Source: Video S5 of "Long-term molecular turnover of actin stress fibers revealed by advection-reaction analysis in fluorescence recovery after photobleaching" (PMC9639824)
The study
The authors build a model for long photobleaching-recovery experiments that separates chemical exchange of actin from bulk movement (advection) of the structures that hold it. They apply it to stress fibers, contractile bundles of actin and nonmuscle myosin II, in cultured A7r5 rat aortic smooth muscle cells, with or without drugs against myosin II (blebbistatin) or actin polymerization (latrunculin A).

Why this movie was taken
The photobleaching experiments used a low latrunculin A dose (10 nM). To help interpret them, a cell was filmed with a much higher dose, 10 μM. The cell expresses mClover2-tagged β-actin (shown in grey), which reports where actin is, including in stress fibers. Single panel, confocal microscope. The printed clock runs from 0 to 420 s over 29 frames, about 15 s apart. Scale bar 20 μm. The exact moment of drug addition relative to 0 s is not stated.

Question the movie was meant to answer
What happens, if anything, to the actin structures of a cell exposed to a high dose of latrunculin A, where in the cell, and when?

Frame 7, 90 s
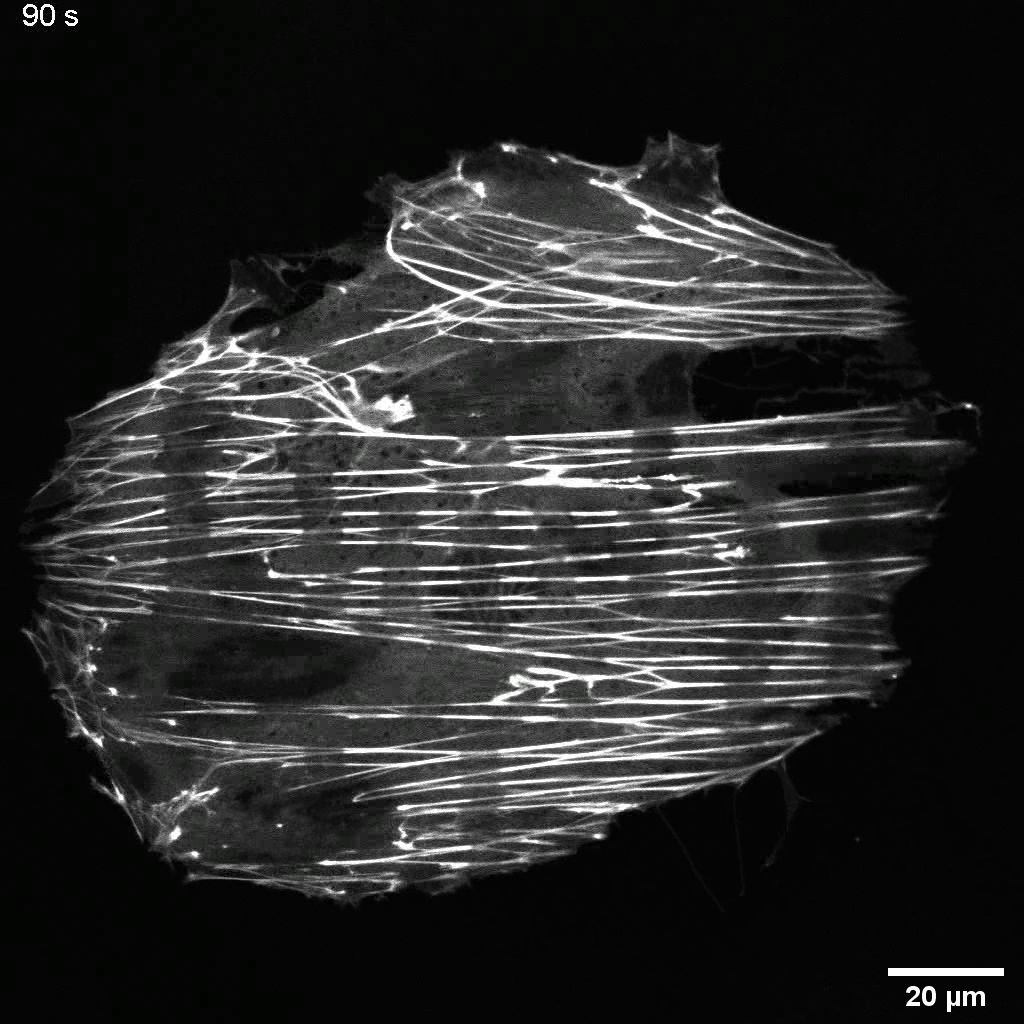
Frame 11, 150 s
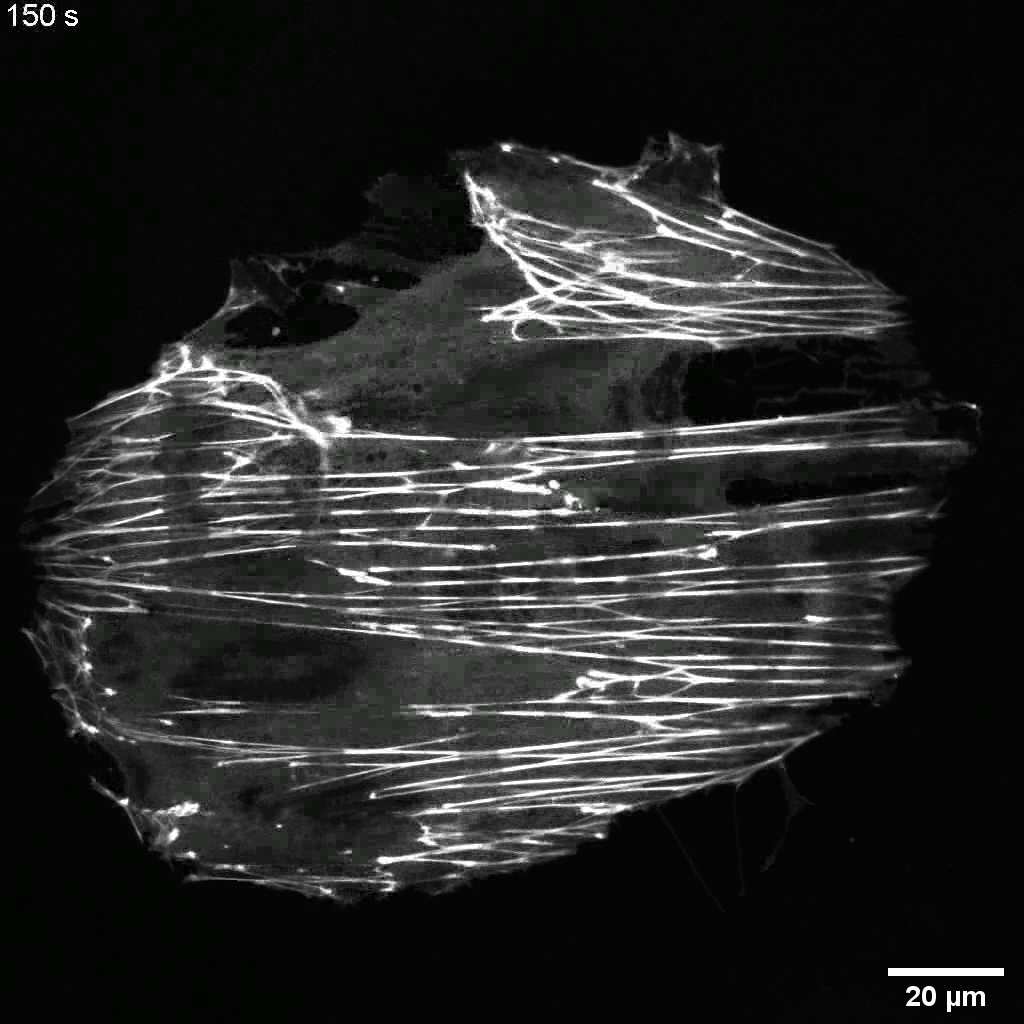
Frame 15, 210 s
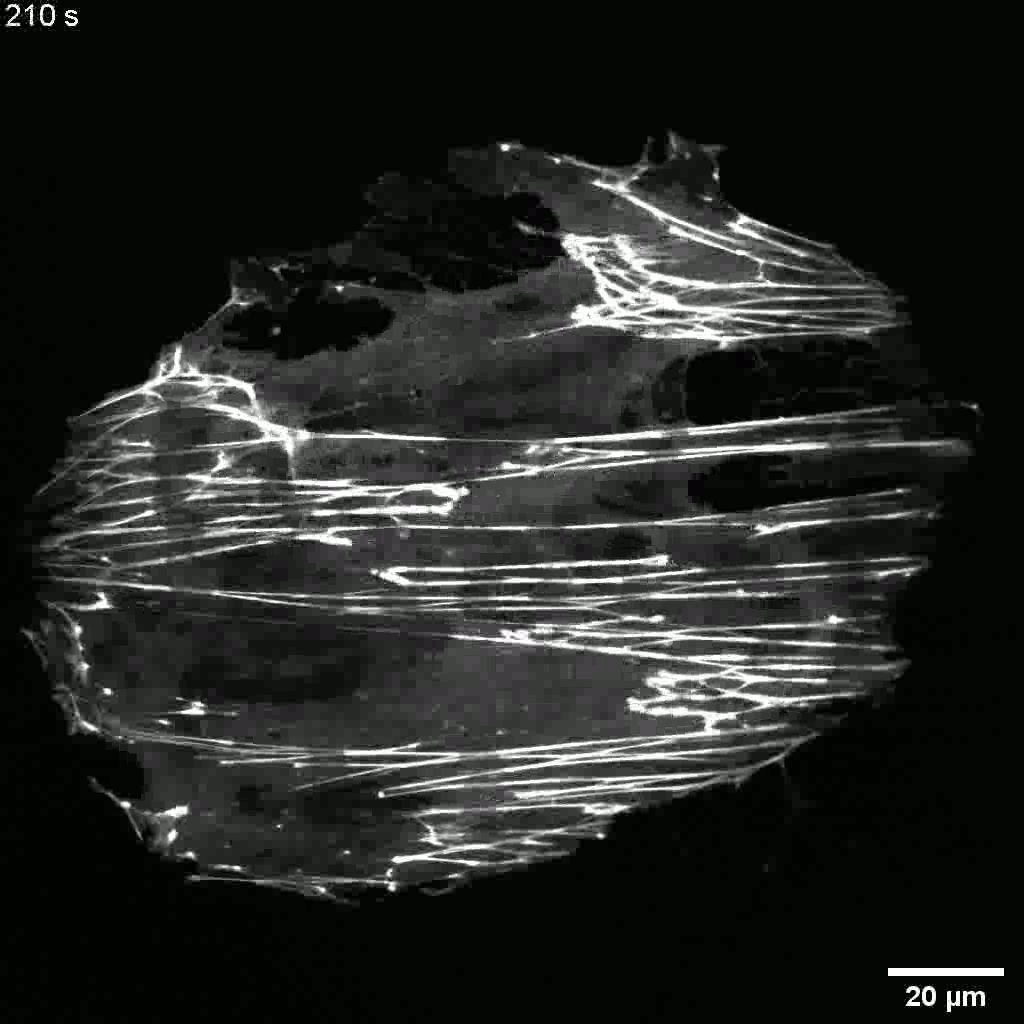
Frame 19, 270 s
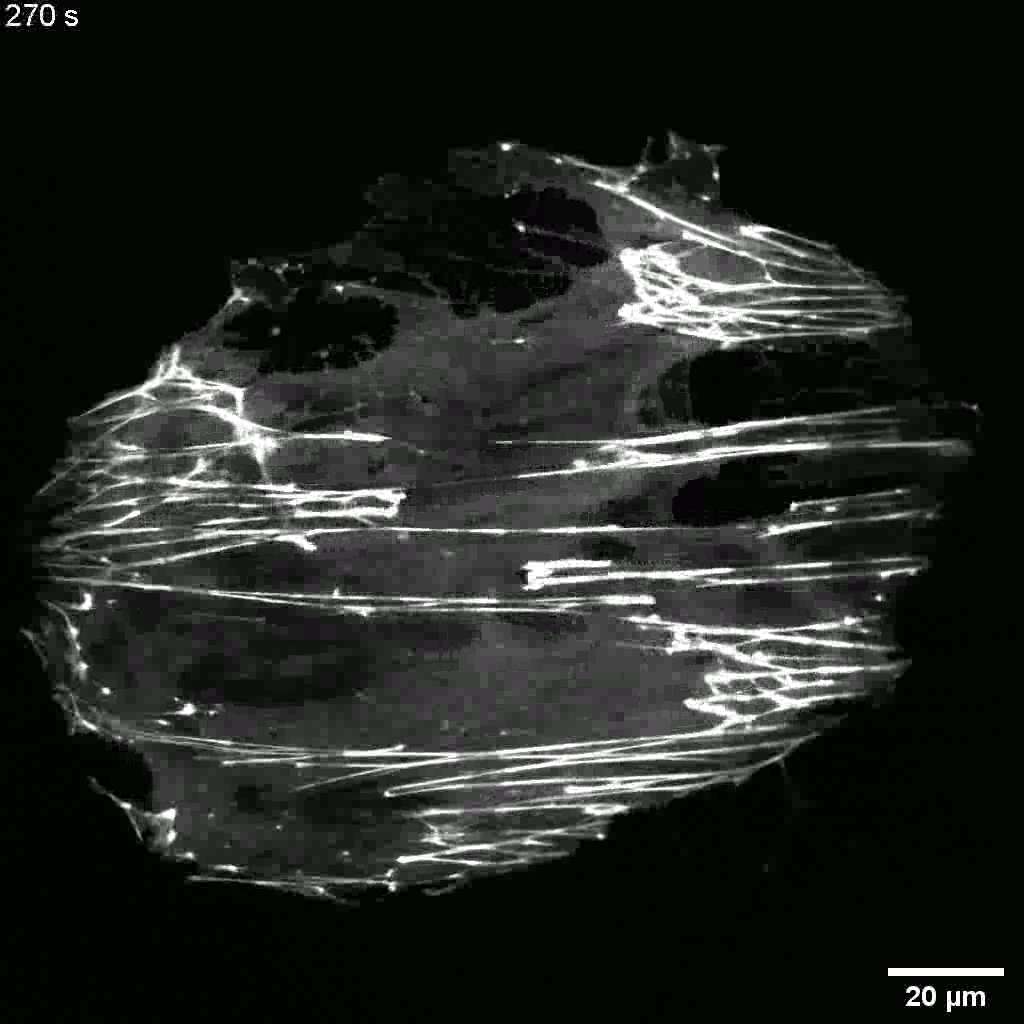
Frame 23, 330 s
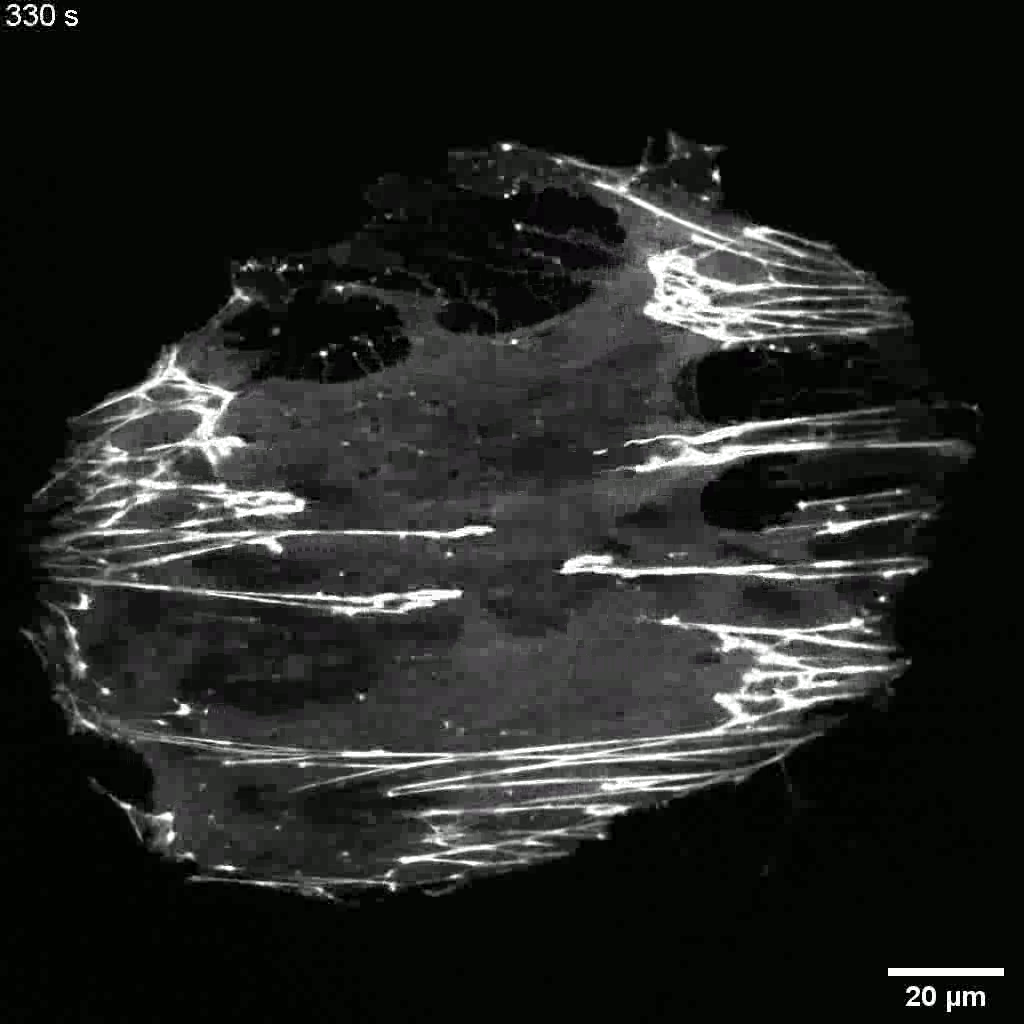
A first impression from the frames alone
One short segment stretches nearly threefold while the rest of the same bundle contracts, and the break falls there. The bleached marks act as rulers. One lengthens from about 7 to 19 µm by 210 s while another on the same bundle shrinks, and the bundle parts between 240 and 255 s inside the stretched segment. This is gradual yielding over minutes, not sudden snapping. Spontaneous strain sites in stress fibers are known and normally repaired with new actin. Blocked repair under latrunculin is a plausible cause (inference), but the weak point is also a bleached patch, so light damage is a rival.

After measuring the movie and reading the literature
Stress-fibre segments stretch where side strands attach
In one cell given a high dose of an actin-blocking drug, three short stretches of actin cable lengthened while neighbouring stretches held or shortened; two of the three then broke, one of them where it had never been bleached, and the third sprang back once its cable lost its far anchor.

What cannot be tested comes first. There is no bleached cell without drug at this scale, no unbleached drug-treated cell and no repair-protein label. Whether latrunculin, light or mechanics causes the yielding is therefore open.

What is seen, in one cell, is three sites. At the reported site the mark was 6.4-6.6 µm long until 75 s, then grew to 17-19 µm at 210 s and about 22 µm at 240 s, while another mark and the bright stretch on the same bundle shortened. The bundle was whole at 240 s and open at 255 s, in the left half of the mark. The observation is real; it starts about a minute earlier than stated.

The second site, on the next bundle, was never bleached. The distance between its two marks grew by about 6 µm, all of it in a thin zone, while both marks shortened. It parted at frames 13-14.

The third site, which my first report dismissed in error, is a bleached mark that went from 46-48 to 75 px by 210 s and then returned to about 40 px without breaking. The return came as the bundle's left end tore free. It was seen once, in heavily compressed frames.

Bleaching is neither necessary (site 2) nor sufficient: 2 of 46 tracked marks truly lengthened by frame 12. Against 1 of 34 unbleached segments, with one unresolved, the numbers cannot say whether it helps. Light damage stays possible at the reported site.

At all three sites a side strand is attached at the edge that moves. At the third it ties to a collapsing neighbour and the edge moves with it. The likeliest reading is uneven load passed by such strands to thin stretches, with two of three failing. This is inference. Side junctions that did not yield were not counted, and at the reported site the side strand moved before lengthening began.

Two measurements limit mechanism. Signal per length did not fall at the reported site, hinting at strands sliding out of the bundle, but it did fall at the third. And the third site's recoil speaks against slow irreversible creep, and against blocked repair being enough to cause failure.

Local thinning and lengthening of stress fibres, ending in repair or rupture, is known, including sites that 'slowly pull apart without repairing' when zyxin and paxillin are depleted. The source paper reports severing at fibre ends only, and none of the figures opened plots this movie. What is added is a small, well-measured set of cases under latrunculin, with an unbleached one among them.

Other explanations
1. Light damage. For: 2 of the 3 lengthened segments are bleached marks, and site 1 broke inside one. Against: 2 of 46 tracked marks lengthened by frame 12, so bleaching is not sufficient here; site 2 lengthened and broke unbleached, so it is not necessary. With 2 of 46 against 1 of 34 unbleached segments (1 more unresolved), the counts cannot say whether bleaching raises the odds. As a contributor at site 1: 0.3.
2. Strand sliding or pull-out instead of stretching. For: at site 1 strand net signal per px was 146-173 (frames 3-5) and 161-198 (frames 10-15) at up to 2.6x length. Against: two comparison marks show flat or rising grey values (94->84; 126->137, then 157 at frame 17), so display changes matter; at site 3 the stretched left part did dim (about 110 to 67, background about 40), as real extension predicts. Contributor at site 1: 0.35; not general.
3. Failed repair under latrunculin (the reader's cause). Plausible, untested; site 3 speaks against it being sufficient. 0.3.
4. Tracking, redistribution or compression artefact. Below 0.05 for sites 1 and 2 (start before the blocky frames). For the late recoil of site 3, in blocky frames, about 0.2.

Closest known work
Nearest opened: PMC3749209. Same: local thinning with lengthening between flanking marks, mostly 2-5 µm in under a minute, then repair or catastrophic break; with zyxin null and paxillin knockdown, sites 'slowly pull apart without repairing'. Differs: no latrunculin, smaller extension. What is left as new: 3 instances in a latrunculin-treated cell, one extending by about 15 µm, an unbleached instance, a side strand at each, and one that recoiled.
PMC11118565 (opened): repair by zyxin, VASP, alpha-actinin; unrepaired sites rupture. No latrunculin passage returned.
PMC5344679 (opened): fragmentation after external stretch and zyxin repair in smooth muscle.
PMC5477492 (opened by keyword; abstract): stress-fibre elasticity depends on zyxin; title-level relevance to the recoil, passages returned did not bear on it.
PMC3711034 (abstract only). Searches covered open papers only, and are used up.

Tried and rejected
- My first report said site 3 (E 738) was a tracking error and that about 30 marks held: wrong. Pictures show real lengthening; the count is now 46 tracked, 2 real.
- General claim of slow irreversible creep: withdrawn, because site 3 shortened again.
- General claim of strand pull-out: withdrawn; site 3 dims.
- Exact break at the left end of the mark: narrowed to the left half.
- Bleaching necessary or sufficient: rejected. Bleaching as contributor: not rejected.
- Flagged lengthening by frame 15 at C168, F830 and A168: ambiguous, low contrast or mixed strands, not counted. C738 is a retracting end, not counted, but it too parts at a mark edge.
- The side-strand tracker's first value (frame 3, x 440) is at the window edge, so that start is a bound.
- Early 'left unbleached' net values in a check (frames 2-4) are spoiled by neighbouring bundles; unused.
- S3 as control: single untreated bundle, too limited.

